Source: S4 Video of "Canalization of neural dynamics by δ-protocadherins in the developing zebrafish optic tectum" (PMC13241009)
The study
The authors show moving gratings to unanaesthetised, agarose-embedded 6-day-old zebrafish larvae, record neural activity in the optic tectum by two-photon calcium imaging, and compare wild types with mutants in the adhesion-molecule genes pcdh19 or pcdh17.

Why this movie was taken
It is the example recording from a pcdh17-5bp mutant, which lacks pcdh17. Neurons throughout the brain express nuclear H2B-GCaMP8s (grey, brighter when calcium rises). One plane is shown from a stack of 7, 10 µm apart; stacks were taken every 1 s for 735 s. Gratings in 12 directions were each shown for 5 s with 10 s of grey between; the set was given three times, 50 s apart. In the wild-type movie the stimulated right eye is towards the top and the analysed left hemi-tectum is in the bottom half of the tectum; the same layout is likely here but not stated. Motion-corrected, brightness and contrast adjusted. No clock, scale bar or stimulus marker is visible in the frames seen.

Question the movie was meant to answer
How do neurons in the optic tectum of a larva lacking pcdh17 behave over repeated presentations of moving gratings?

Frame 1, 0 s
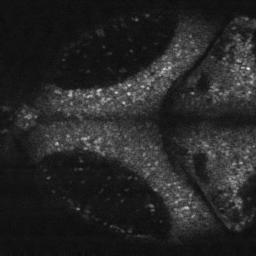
The larva's optic tectum, its main visual centre, is made of two lobes meeting at the midline. Each lobe has a dense band of periventricular neuron bodies wrapped around a neuropil, where their dendrites meet retinal axons. Because H2B-GCaMP8s sits in nuclei, the cell-body bands are bright and the neuropils are dark ovals, dotted with a few nuclei that are probably interneurons. The cell-dense tissue behind the tectum is probably cerebellum, and the small midline cluster in front is probably pineal or habenular.

Retinal axons cross the midline, so gratings shown to the right eye should mainly drive the left tectum, likely the lower lobe here. Direction-tuned inputs and local inhibition normally make different subsets of neurons respond to different directions. Pcdh17 is a homophilic adhesion molecule, so the experiment asks whether tectal neurons still respond reliably to repeated motion without it.

For now, the mutant's basic layering looks intact. Scattered nuclei stand out in both bands, more strikingly in the upper one, against a dim majority. This could be sparse spontaneous firing, but one frame cannot separate raised calcium from uneven expression or a tilted plane. Nuclear calcium also lags spiking, so brightness reflects the preceding seconds.

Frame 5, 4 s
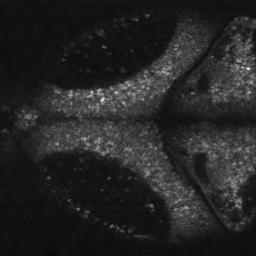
Tectal activity stays sparse, with no wave of recruitment through either periventricular band. The clearest candidate for a calcium event is one neuron in the front half of the upper lobe's band: its nucleus stands out by 2 s, is brighter by 3 s and at 4 s is about 40% above its level at 0 s. At least two other nuclei in the same part of the band brighten over the same seconds, so it is the strongest of a few and not alone. A burst of spikes, with calcium entering the cell and then the nucleus, would give this stepwise rise and persistence. It is probably spontaneous, but stimulus timing is unknown.

Several other nuclei in the same band that stood out at 0 s have faded, which could be calcium clearing after earlier firing. However, the tail ends of both bands dim together while nuclei along the lower lobe's outer edge become clearer, so the plane probably settled slightly in depth after the first frame and may explain part of every change here. The probably stimulated lower band shows no coordinated response, so this interval does not yet test the mutant's response to motion.

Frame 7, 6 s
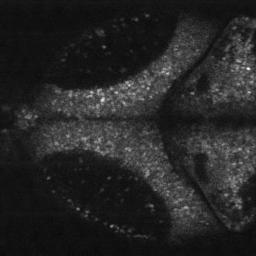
The tectum stays in a sparse state, and neither periventricular band is recruited as a whole. The candidate active neuron in the front half of the upper lobe still outshines its neighbours and is as bright at 6 s as at 4 s. Its signal has now lasted about four seconds, which fits either continued firing or slow clearance of calcium from the nucleus after a burst. Until it clearly falls back, a stable bright nucleus shifting slightly in depth remains possible.

In the front part of the lower band, a loose group of neurons begins to brighten at 6 s, by roughly 5% on average, while the front of the upper band does not. A rise confined to one side argues against a whole-plane shift, so this is probably a small group of cells starting to fire. The middle and rear of the lower band, probably the lobe driven by the stimulated eye, keep much the same pattern. Without stimulus timing, their quiet says nothing about whether losing pcdh17 weakens motion responses.

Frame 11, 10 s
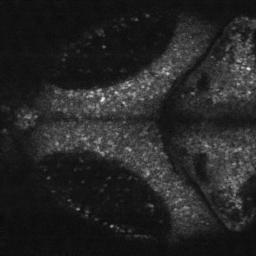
A small group of neurons in the front of the lower periventricular band fires briefly. Their nuclei peak near 8 s, about 10% above their level at 2–4 s, and are back near it by 10 s, with no matching rise in the front of the upper band. The rest of the lower band does not join. The event is weak and, since stimulus timing is unknown, could be spontaneous; tectal neurons are known to fire in groups without visual input (PMC8075578).

The candidate neuron in the front half of the upper band is slightly brighter still at 10 s, about half again its level at 0 s. It has been raised for about eight seconds. A single brief burst should have begun to clear by now, even with slow nuclear calcium, so continued firing fits best; a constitutively bright nucleus would not climb this way unless it were drifting into the plane.

Deeper in the same band and slightly further back, one neuron's nucleus becomes somewhat clearer by 10 s, a weak candidate for rising calcium. Nothing here can yet be called a motion response in the mutant.

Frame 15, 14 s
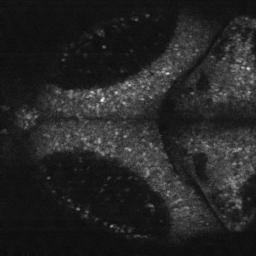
Two neighbouring neurons midway through the depth of the lower periventricular band are now the best candidates for calcium rises in the probably stimulated lobe. The rear nucleus of the pair is clearer by 11 s and still stands out at 14 s. The one just in front of it climbs steadily and is distinct by 14 s. Their persistence fits a few spikes followed by slow nuclear calcium, but two cells do not make a population response, and their trigger is unknown.

In the upper band, the long-bright neuron peaks around 12 s, about 50% above its level at 0 s, and is still close to that at 14 s. A rise this large followed by a plateau favours sustained firing, although slow drift into the plane is not excluded. The weak candidate behind it has faded, so it was at most a small transient.

The nuclei scattered in the neuropil hold nearly the same brightness over these seconds, so no obvious depth shift accounts for the new pair. Nothing here yet shows a motion response in the mutant.

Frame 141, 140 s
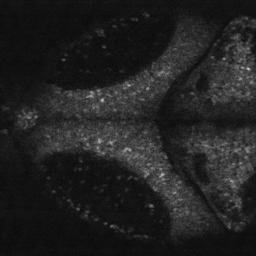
Neurons in the probably stimulated lower lobe have switched from sparse firing to repeated group responses. The middle and rear of its periventricular band step up at 16 s and stay raised, then surge near 36–38 s and again near 56 s, when the rear band rises by about a third, the strongest response so far. From about 65 s the pulses become regular, starting every 15 s near 65, 80, 95, 110 and 125 s. That spacing matches 5 s of grating plus 10 s of grey, so the gratings probably begin at about 65 s and retinal input drives these cells in every slot. The surges at 36 and 56 s come before that and may answer some other visual event.

The last pulse shows the time course: nuclei rise by 126 s, stay high to about 130 s, and are close to baseline by 140 s as firing stops and nuclear calcium clears. Different slots light partly different cells, as direction-tuned neurons would. Visual motion therefore still recruits tectal neurons without pcdh17.

The upper band shows no matching pulses. It has instead dimmed by nearly a fifth, mostly in the first minute, perhaps from falling spontaneous activity, bleaching or depth drift. Its long-bright neuron has declined by about a third, more than other bright nuclei nearby, which favours subsiding calcium over constitutive expression. The tissue behind the tectum, probably cerebellum, fires on both sides near 96 and 120 s, perhaps with attempted movements.

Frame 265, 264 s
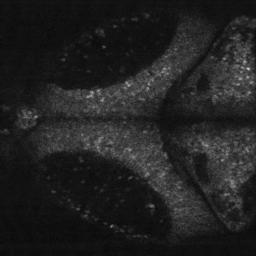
The probably stimulated lower lobe has completed a long run of responses and is now resting. Between 140 and 245 s its middle and rear neurons brighten and clear about every 15 s, in slots starting near 140, 155, 170, 185, 200, 215 and, more weakly, 230 s. With the pulses since 65 s this makes twelve, the number of directions in one set. The amplitude and the cells involved change from slot to slot, with particularly clear rear-band responses near 204 and 218 s, as expected if neurons differ in preferred direction.

From about 245 to 264 s no pulse appears, and nuclei settle toward an even, low level. This is probably the start of the 50 s rest between sets: firing has stopped and calcium has cleared. Without pcdh17, then, tectal responses both follow the stimulus train and end with it.

The upper band stays out of step with this rhythm. Its long-bright neuron has sunk to the level of other bright nuclei, as expected if a prolonged calcium signal has slowly subsided. The tissue behind the tectum, probably cerebellum, fires on both sides near 170, 210 and 230 s and fades over tens of seconds, which may accompany attempted movements and does not occur in every stimulus slot.

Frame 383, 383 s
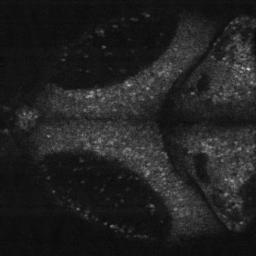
The probably stimulated lower lobe is in the middle of a second train of responses. Its rear and middle neurons fire as a group near 268 and 285 s, while the rest between sets should still be running, and then in slots starting near 295, 310, 325, 340, 355 and 370 s. The two early pulses repeat those of about 38 and 56 s after roughly 230 s, and the regular pulses restart 230 s after the first began at 65 s. That is the stated cycle, so the same sequence is probably being shown again. The early pair is locked to the cycle too, which makes spontaneous firing unlikely, but nothing here shows what triggers it.

The latest pulse is typical: nuclei are near baseline at 369–371 s, rise by 373 s, stay high to about 379 s and have faded by 383 s. This fits firing during a 5 s grating and clearance of nuclear calcium in the grey. Recruitment without pcdh17 is therefore repeatable.

The upper band does not follow the pulses, but a patch of neurons in its front part fires at about 286 s and fades over some 20 s, just as the probable cerebellum brightens on both sides. A shared internal or motor-related event could explain this. The upper band's long-bright neuron has fallen to nearly half its early peak, which weakens constitutive expression as an explanation.

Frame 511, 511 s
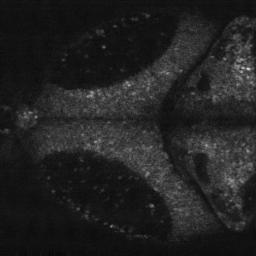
The probably stimulated lower lobe has finished a second set of responses, rested, and fired again. Its middle and rear neurons pulse in slots starting near 385, 400, 415, 430, 445 and, more weakly, 460 s, which completes another twelve since 295 s. From about 475 to 497 s the band is quiet and lower than at any earlier time, as expected in a rest.

A further group response then passes through the lobe. Nuclei are near baseline at 497 s, brighten by 499 s, peak around 499–501 s, dim by 505 s and are mostly back by 511 s. Activity reaches deep in the band, with a conspicuous cluster near the rear edge. The upper band shows no matching pulse. This response falls inside the expected rest and so is probably not a grating response, but it comes about 230 s after the one near 268 s and therefore recurs with the stimulus cycle. A visual event other than the gratings, such as a screen change, is a better guess than a spontaneous assembly.

Neurons lacking pcdh17 thus still answer every slot of a second set. The upper band's long-bright neuron is now no brighter than its ordinary neighbours, so its early brightness was probably prolonged calcium or a cell that has drifted out of the plane.

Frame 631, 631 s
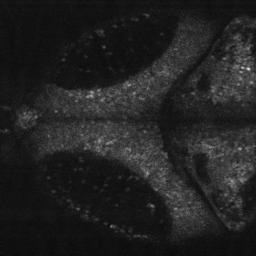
Neurons in the probably stimulated lower lobe are well into a third train of responses. The second of two pulses in the rest comes near 515 s, about 230 s after its counterpart at 285 s. Regular pulses then start near 525, 540, 555, 570, 585, 600 and 615 s, again 230 s after those of the previous set. Gratings are the likely drive for the regular pulses.

The latest response is the strongest of these in the middle of the band and reaches forward as well. Nuclei are low at 615 s and bright at 617 s, individual nuclei stand out sharply to about 621 s, most dim by 625–627 s, and only a few mid-band nuclei remain modestly bright at 631 s. Fast recruitment followed by uneven fading fits firing that has stopped, with nuclear calcium clearing at different rates.

The upper band has no matching pulse. One neuron near its front midline has roughly doubled in brightness since about 550 s and is still distinct at 629 s, a slow change of its own that does not follow the 15 s rhythm. The probable cerebellum fires on both sides near 583 s.

Many lower-band neurons respond most in the same slots of this set as in the two before, so cell-specific preferences seem to survive the loss of pcdh17. Whether they are normally sharp needs a wild-type comparison.

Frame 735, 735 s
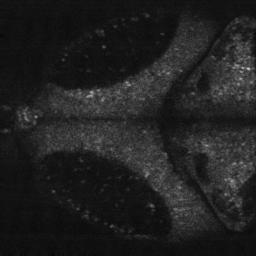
The probably stimulated lower lobe completes its third set of responses and ends the recording quiet. Its middle and rear neurons pulse in slots starting near 630, 645, 660, 675 and 690 s, the last of twelve since 525 s. Responses near 635, 665 and 680 s are still strong, so there is no obvious loss of responsiveness by the end of the third set.

From about 705 s the pulses stop and nuclei keep dimming through 735 s, with a few near the neuropil flickering weakly. This fits cleared calcium and little new firing once the gratings end. The final level is some 6% below that of the previous rest, more than the small decline in the upper band, so both falling activity and gradual bleaching may contribute. The bright nuclei along the upper band's neuropil edge persist at a steady level, which fits high reporter expression. The probable cerebellum fires once more on both sides near 689 s.

Three blocks of twelve pulses, 230 s apart, match the stated protocol. Without pcdh17, tectal neurons thus follow each presentation in all three sets, and many keep the same preferred slots. Whether their tuning or reliability is normal needs many cells, the stimulus order and comparison with wild types.

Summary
Gratings seen by the right eye probably drive the opposite tectal lobe through crossed retinal axons. Spiking there raises calcium, which reaches nuclear GCaMP with a lag and clears over seconds. The lower lobe is very likely the stimulated one: its neurons repeat their activity from set to set, the upper lobe's do not, and the wild-type recording shows the same asymmetry.

After a sparse opening (0–14 s), the middle and rear of the lower periventricular band step up at 16 s and surge near 38 and 56 s. They then pulse every 15 s, matching 5 s of grating plus 10 s of grey, in three blocks of twelve starting near 65, 295 and 525 s. The blocks repeat every 230 s, exactly the stated cycle. On average the band peaks about 9–11% above baseline 2–4 s into a slot and is back near baseline within 10–12 s. Two further pulses precede each later block (about 268 and 285, 500 and 515 s). They recur with the cycle but fall in the rest between sets. The upper lobe has only isolated events, such as a patch at its front near 286 s. The probable cerebellum fires on both sides at irregular times.

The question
The movie answers this well for one larva and one plane. Without pcdh17, tectal neurons respond to what are almost certainly the gratings, in every slot and through the third set. Mean response does not obviously fall (about 10% in the first set, 9% in the second and 9% in the third). The quiet at 245–264, 476–496 and after 705 s shows that the responses end.

Responses are also cell-specific. In the slot that a nucleus preferred in the first two sets, it rises about 22% in the third, against 8% in other slots. About two thirds prefer the same or a neighbouring slot, where chance would give a quarter. So stimulus preference survives the loss of pcdh17. In wild-type tectum, periventricular neurons are likewise direction-selective (PMC5702351).

Stimulus directions are not marked, so preferred directions cannot be named. One wild-type and one mutant plane, with different brightness and expression, cannot show whether tuning, reliability or correlations between cells differ.

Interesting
1. Neighbouring slots recruit similar sets of neurons, distant slots less similar ones, and the last slot resembles the first despite the rest between them. The same wrap-around appears in the wild type. Direction was probably stepped around the circle in the same order each set, so this mutant's tectum seems to keep an ordered representation of direction. Confidence is moderate, since calcium left over from one slot adds some likeness to the next. Stimulus logs and fitted tuning curves would test it.

2. The two pulses before each later block are stronger than an average grating response, and the second of them weakens over the sets. Similar pulses appear in both pcdh19 mutant recordings but not in the wild-type one. They could reflect a visual event shown only in some sessions, such as a screen change, or a real difference in excitability. Their recurrence is certain, but a genotype effect is only a guess from one larva each. Stimulus logs, luminance-only controls and more larvae would help.

3. The upper band dims by nearly a fifth, mostly in the first minute, while nuclei in its neuropil change much less and the wild-type upper band falls by only about 5%. Its long-bright neuron rises by half in 12 s, sinks below its steady bright neighbours by about 450 s and partly recovers. Spontaneous activity or arousal may subside as imaging begins. Confidence is low, because depth drift and bleaching compete. Longer dark baselines with volumetric registration, in both genotypes, would test this.

